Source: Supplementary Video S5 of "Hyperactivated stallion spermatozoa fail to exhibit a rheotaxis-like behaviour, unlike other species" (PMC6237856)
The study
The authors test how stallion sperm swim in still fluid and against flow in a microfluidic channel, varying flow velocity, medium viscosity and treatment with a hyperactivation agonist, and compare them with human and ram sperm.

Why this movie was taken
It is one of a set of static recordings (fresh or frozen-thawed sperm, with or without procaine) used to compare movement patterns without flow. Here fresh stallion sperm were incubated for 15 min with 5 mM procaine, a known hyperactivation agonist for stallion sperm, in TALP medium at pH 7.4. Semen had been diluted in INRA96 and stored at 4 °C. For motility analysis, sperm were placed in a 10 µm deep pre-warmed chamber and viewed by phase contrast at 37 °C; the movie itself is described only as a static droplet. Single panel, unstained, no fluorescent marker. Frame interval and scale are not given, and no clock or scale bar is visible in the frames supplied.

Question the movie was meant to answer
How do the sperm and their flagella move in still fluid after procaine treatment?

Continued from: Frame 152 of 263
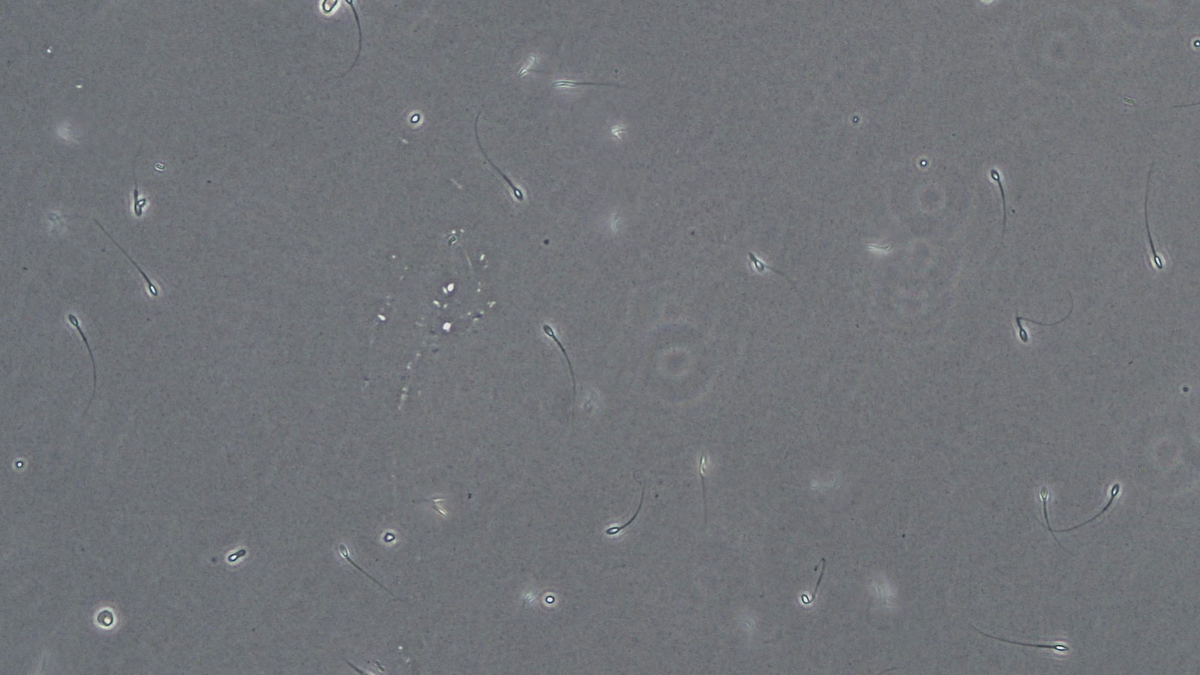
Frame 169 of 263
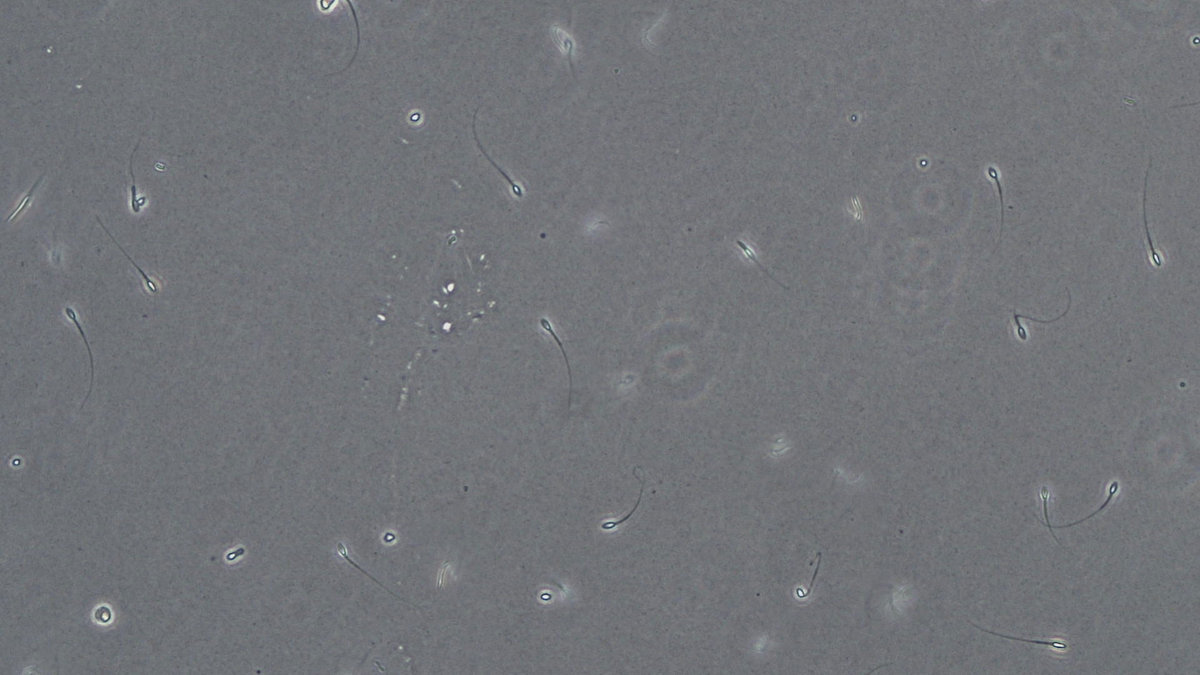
Some of the motile sperm hold their one-sided bias across repeated turns, so they swim in place. The swimmer beside the mid-field curved cell's tail goes counterclockwise round its small loop again and starts further round. The one to the right of the curl-tipped cell's neighbour loops about twice clockwise, in less time per circuit. Keeping one handedness suggests that neither cell flips over along its long axis: in mouse sperm, rolling lets an asymmetric beat average to a straight path, whereas sperm that do not roll swim in circles (PMC4354980). A planar, asymmetric beat, perhaps stabilised by the glass, would explain this and fits hyperactivation.

The curl-tipped cell's neighbour again behaves differently. It turns down and to the right, swings back upward, then veers right again, gaining most of a sperm length. Its bias probably alternates, or it rolls.

Another swimmer arcs under a round body to the other side, barely moving it; it is continuing its counterclockwise orbit of that body. The slow mid-field cell's head keeps pivoting as the cell advances.

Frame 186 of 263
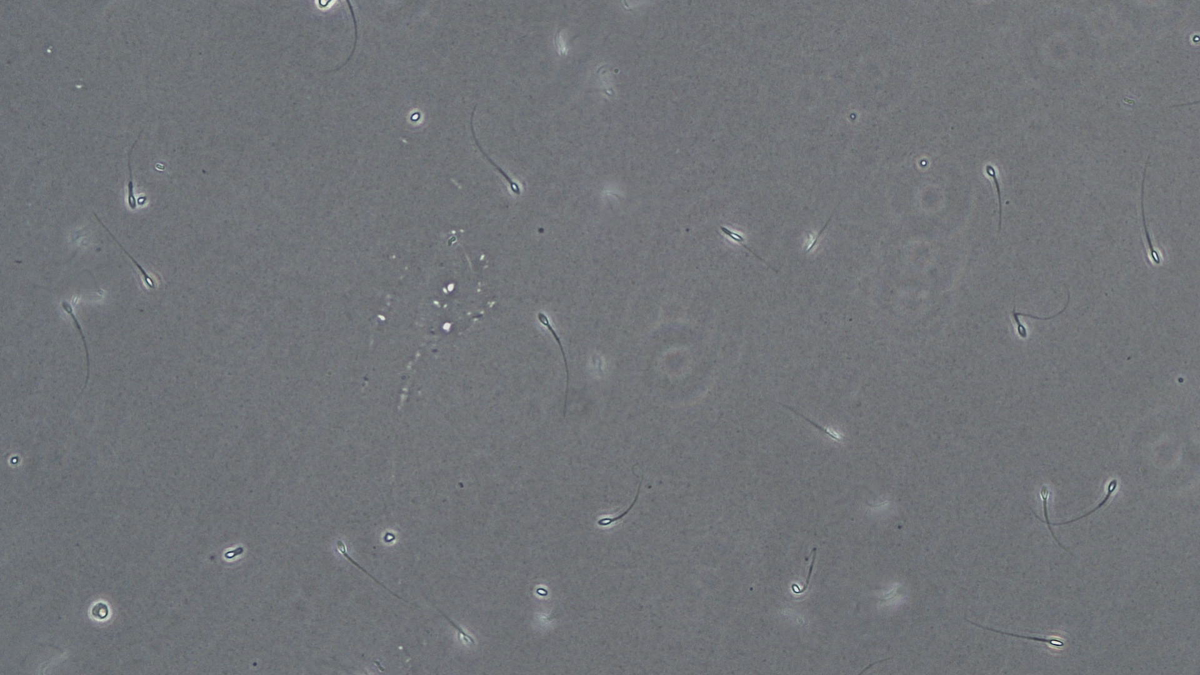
The motile sperm keep to two turning modes, which suggests that the beat's bias is stable in some axonemes and switches in others. The swimmer beside the mid-field curved cell's tail completes another counterclockwise circuit in about 13 frames, while the one to the right of the curl-tipped cell's neighbour goes round clockwise about twice, also drifting slightly. That repeated handedness again suggests little rolling.

The neighbour itself heads down and right with its tail trailing, swings counterclockwise to point upward, then turns clockwise back to its earlier heading, gaining about half a sperm length. This repeat of its previous pattern favours a periodic reversal of bias, or rolling, over chance collisions. Another sperm travels most of the way round a round body that barely shifts; having already circled it repeatedly, it is probably guided by its own curved path or held there by surface contact.

The slow mid-field cell creeps steadily headward, more than a tenth of a sperm length and farther than quiescent cells drift, so its beat is weakly propulsive.

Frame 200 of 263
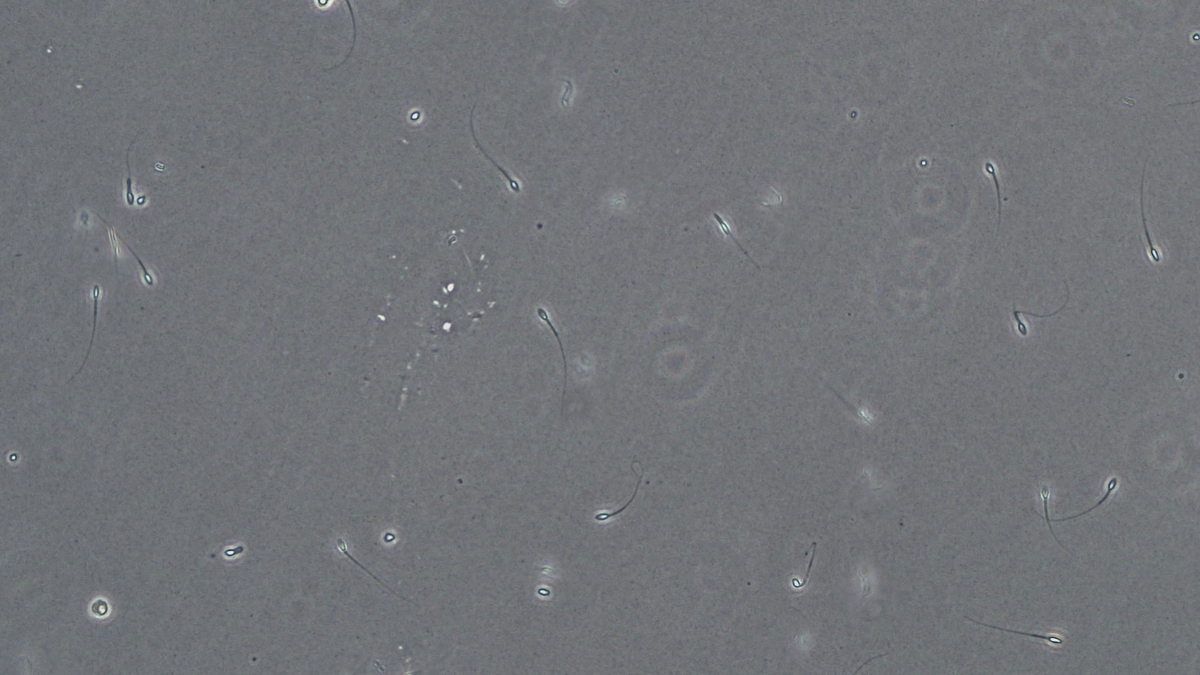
The turning modes persist, so the beat's bias behaves like a stable property of each axoneme. The swimmer beside the mid-field curved cell's tail makes another counterclockwise circuit, again in about 13 frames, and the clockwise looper goes round more than once, drifting slightly. In contrast, the curl-tipped cell's neighbour swings counterclockwise until its tail trails straight down, then clockwise back to its down-and-right heading, gaining only about a third of a sperm length. This further repeat strengthens the case for regular bias reversal, or rolling, over collisions.

Another swimmer curves halfway round a round body, which barely moves. On the left, a resting cell shifts and pivots as a swimmer works past its head, yet its tail keeps the same gentle arc. Its flagellum was therefore probably carried by contact or flow, at least at first.

The slow mid-field cell advances headward again, as weak propulsion would produce.

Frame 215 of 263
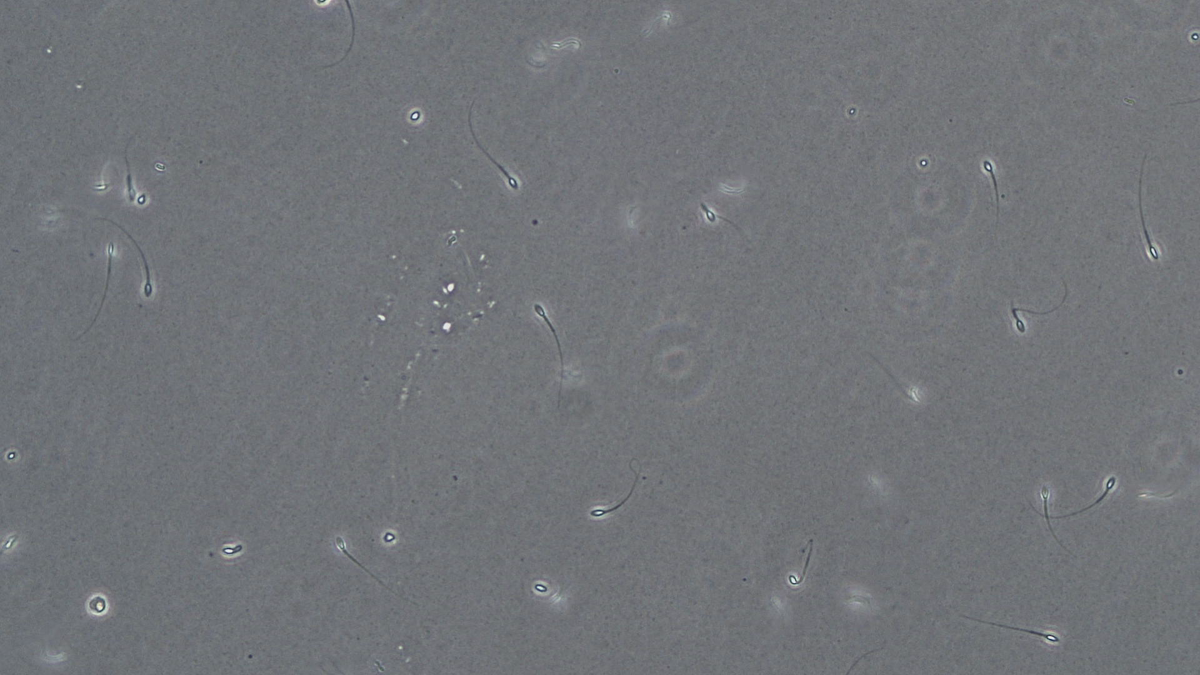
The turning modes still hold, and each motile sperm keeps its own tempo, as expected if its axoneme's bias is stable. The swimmer beside the mid-field curved cell's tail makes another counterclockwise circuit in about 13 frames, while the clockwise looper, now below the curl-tipped cell's neighbour, completes two with little drift. The neighbour again swings to point upward, tail trailing straight down, then returns clockwise to down-and-right, gaining about half a sperm length. This further repeat favours periodic bias reversal, or rolling, over collisions.

On the left, two cells I called resting now move in opposite directions, so bulk drift cannot explain it. One advances steadily headfirst by over a third of a sperm length, its head briefly smeared; the other's nearly straight tail becomes a broad arc. Swimmers work close by, so flow or contact is likely, but weak beating in the advancing cell is possible. These tails are flexible, and "resting" may have been too firm a label.

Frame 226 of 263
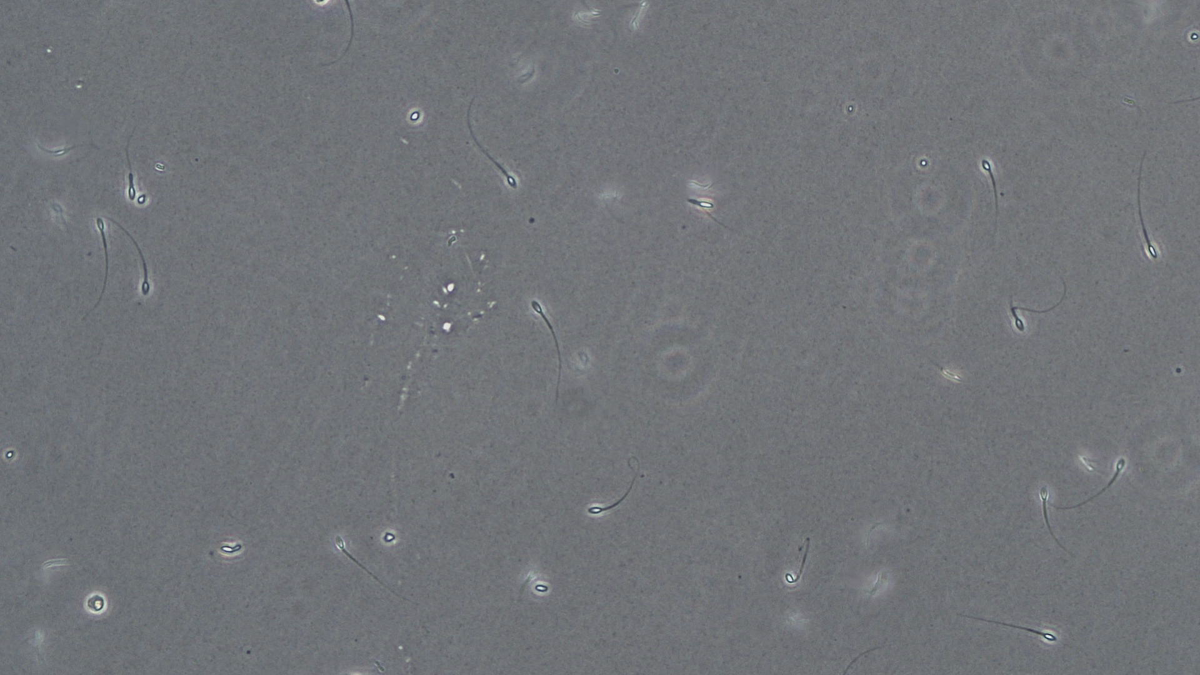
A beating sperm can push a passive one, which shows here more clearly than before. A swimmer approaches the long curved cell beside the field's edge, overlaps its head and leaves on the far side. That head blurs and shifts about a fifth of a sperm length, then sharpens again with the tail's broad arc largely unchanged, while the adjoining quiescent cell barely moves. The shove is therefore local, by contact or near-field flow, with no sign that the pushed axoneme restarted.

The turning modes persist. The curl-tipped cell's neighbour again swings counterclockwise to point upward, tail straight down, then clockwise to down-and-right, gaining about a third of a sperm length. This fifth repeat comes while the looper below it makes about one and a half clockwise circuits. The swimmer beside the mid-field curved cell covers most of another counterclockwise loop.

On the left, one "resting" cell keeps advancing headfirst, which slightly favours weak beating, although swimmers remain close.

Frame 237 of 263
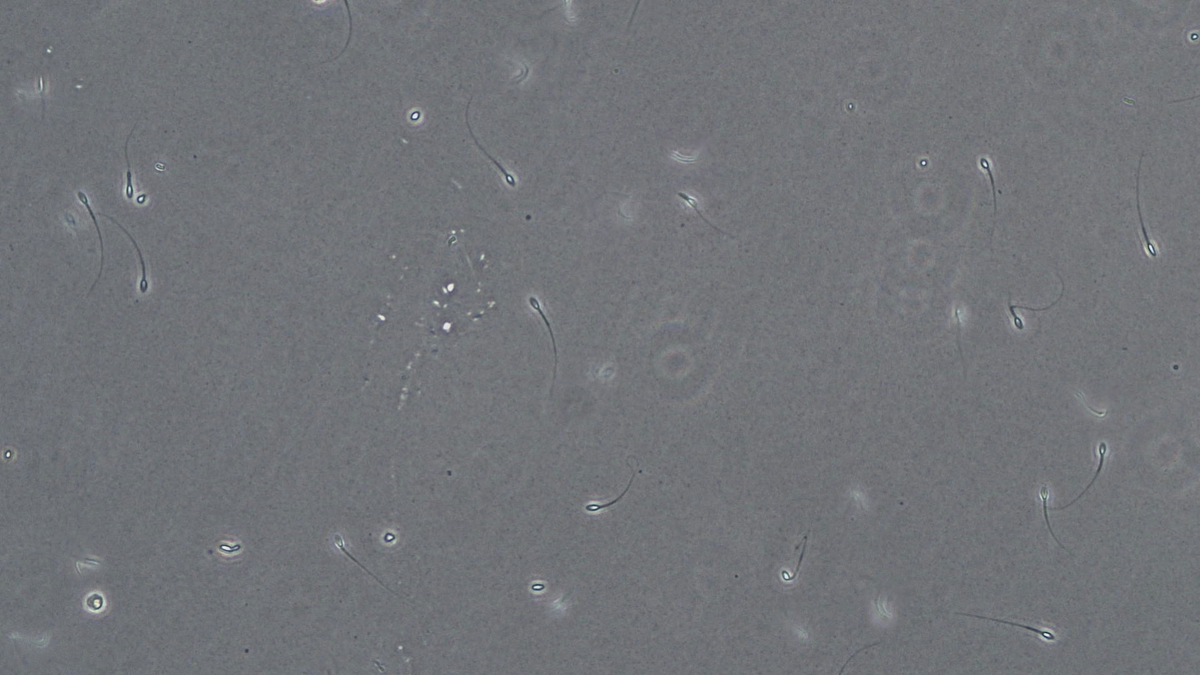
Swimmers keep pushing passive cells, and here the push starts and stops with the encounter. As one swimmer sweeps over the head of the long curved cell beside the field's edge, that cell pivots and shifts about a fifth of a sperm length. It then nearly stops once the swimmer moves off, although the swimmer stays nearby. At this scale nothing coasts, so that timing fits an external push rather than a restarted axoneme.

The turning modes persist. The curl-tipped cell's neighbour swings counterclockwise from down-and-right to upward, its tail again straight behind, gaining about half a sperm length; the return is not yet visible. Two loopers below it both circle clockwise, the upper about one and a half times, while the mid-field looper completes most of a counterclockwise circuit.

On the left, one "resting" cell advances about a third of a sperm length and its tail bows differently, while its neighbour only drifts. A swimmer stays beside its head, so my slight preference for weak beating was premature.

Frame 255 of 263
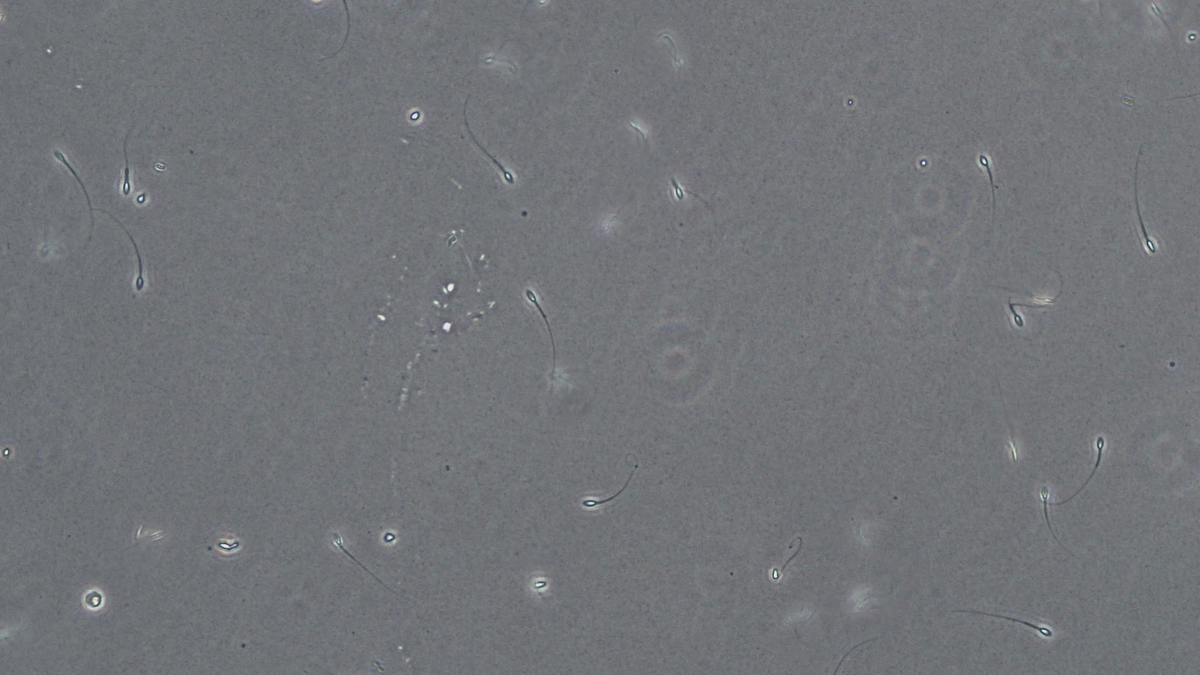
The beat bias still differs between axonemes. The curl-tipped cell's neighbour, now far from that cell, finishes the clockwise return left pending, passing the kinked-tail cell's head, swings back to point upward with its tail straight down, then turns clockwise again. It gains about half a sperm length and overlaps the kinked-tail cell's tail, which keeps its shape. Repeating the rhythm while crossing another cell argues further against collisions as its cause.

The mid-field looper completes more than one counterclockwise circuit and two clockwise loopers near the hook-tailed cell each make about two, nearly in place. A different swimmer, coming from the field's edge past the long curved cell, zigzags and ends with its tail straight behind, so alternation is not unique to one cell.

On the left, the "resting" cell advances headfirst steadily by over a third of a sperm length and leaves behind a swimmer that is itself circling nearly in place. With that neighbour increasingly distant, weak beating becomes the more plausible cause, although it is not proven. Near the lower edge, the hook-tailed cell's head pivots and its tail changes shape as swimmers pass, probably passively.

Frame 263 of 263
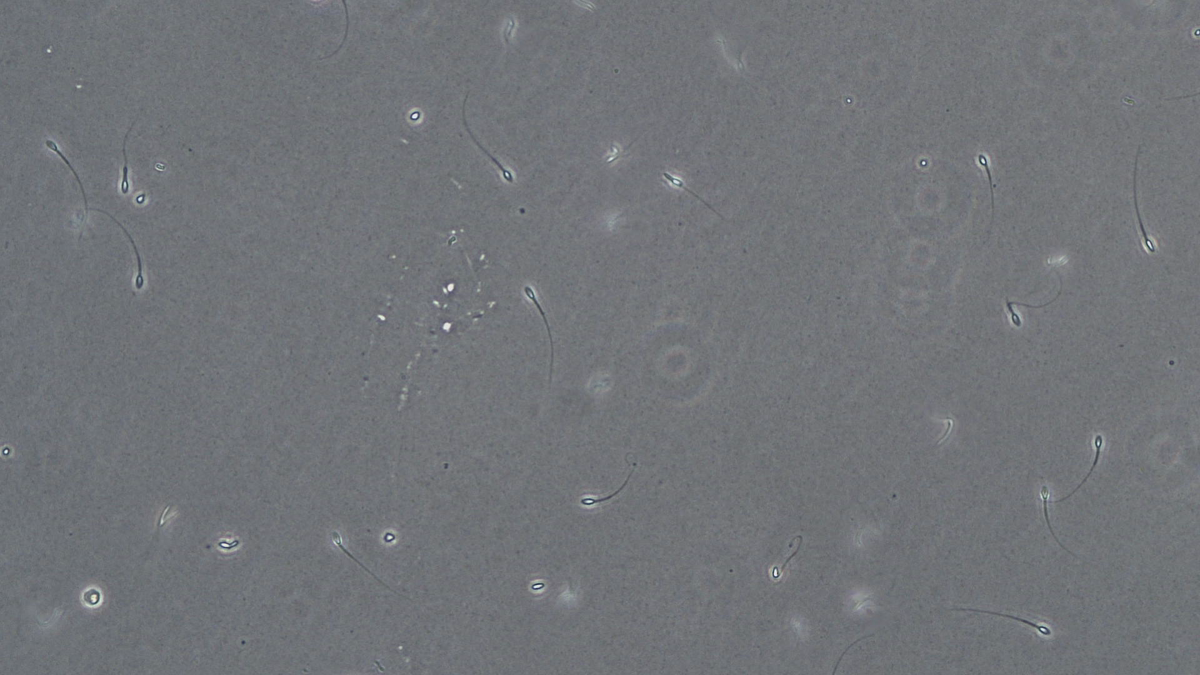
The turning modes hold to the end: two clockwise loopers near the hook-tailed cell each complete about one circuit and return almost to their start, while the mid-field looper covers somewhat more than half a counterclockwise one beneath the curved cell's tail. That matches its 13-frame rhythm, so sustained bias differs between axonemes in tempo as well as direction. The traveller above the loopers swings through wide turns but gains about half a sperm length, as expected if thrust accompanies an alternating bias.

The former neighbour of the curl-tipped cell leaves the kinked-tail cell's tail, which keeps its shape even after prolonged overlap. On the left, the "resting" cell edges headfirst while an adjacent cell stays put; the swimmer near its tail circles in place, which makes a steady push less likely than weak beating without excluding it.

Overall, many motile sperm turn vigorously with limited progress, consistent with hyperactivation. Confirming it would require resolved flagellar waves, and attributing it to procaine requires comparison with untreated sperm.

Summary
Sperm swim because dynein motors, fuelled by ATP, slide the axoneme's microtubules to bend the tail. A symmetrical beat mostly drives a cell forward, while a biased one turns it. Two kinds of vigorous swimmer are present from the start and persist to frame 263. Circlers loop nearly in place, on paths a little under half a sperm length across: those beside the mid-field curved cell and near the left edge go counterclockwise in about 13 frames, and several others clockwise in about 8. Travellers turn alternately both ways, one swing each way taking about 11–14 frames in the best-followed cells, and so zigzag forward. Two of these end four to six sperm lengths from where they were first followed (frames 1–192 and 90–263).

Calling every other cell passive was too simple. The mid-field swiveller bends its resolved tail slowly and travels more than two sperm lengths headfirst, while the nearest quiescent sperm drift less than one. A "resting" cell on the left drifts with its neighbours until a swimmer strikes it near frame 190, then moves headfirst by more than a length. Both may beat weakly. Kinked and curl-tipped cells largely keep their shapes.

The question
The movie answers this partly. After procaine, motile sperm in still fluid turn vigorously and make limited progress, by looping or by zigzagging, alongside many that do not visibly swim. In the companion movie of untreated fresh sperm (Video S4), head movement per frame is similar but paths are much straighter: net displacement over 24 frames is about 0.4 of path length, against about 0.1 here, and about half of the tracked stretches exceed one sperm length, against 5%. The difference fits large, asymmetric, hyperactivated bends and an effect of procaine, though it rests on one automatically tracked recording of each. Flagellar motion is answered poorly: the fastest tails smear or vanish, and those briefly resolved, often nearly straight at the end of a swing, do not show the wave. Bent tails in quiescent cells are not evidence of hyperactivation. With no time scale, beat frequency and speed cannot be judged.

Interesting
1. Loopers keep their own direction and tempo throughout; the mid-field one makes about 20 circuits. In mouse sperm that do not roll, an asymmetric beat gives circles whose direction depends on which face is up (PMC4354980), so suppressed rolling is a likely cause. I am confident of the looping, less so of the cause. In the longest-followed free loopers, the counterclockwise ones are also slower, which may be chance. High-speed imaging of roll and waveform at different chamber depths would test it.

2. Travellers swing counterclockwise, then clockwise, at a regular rhythm, even while overlapping another cell: the curl-tipped cell's former neighbour keeps it up across the kinked-tail cell's tail (frames 252–262). Their bias may reverse periodically, perhaps with calcium, or they may roll. The rhythm is fairly certain, the mechanism a guess. Calcium imaging paired with roll tracking would separate these.

3. One swimmer stays beside the same round body near the lower edge and orbits it counterclockwise about ten times, once every 25 frames or so. Surface contact or near-field flow may hold it, or its own curved path may simply match the body. I am confident of the orbit, not of the cause. Beads of different sizes would test this.

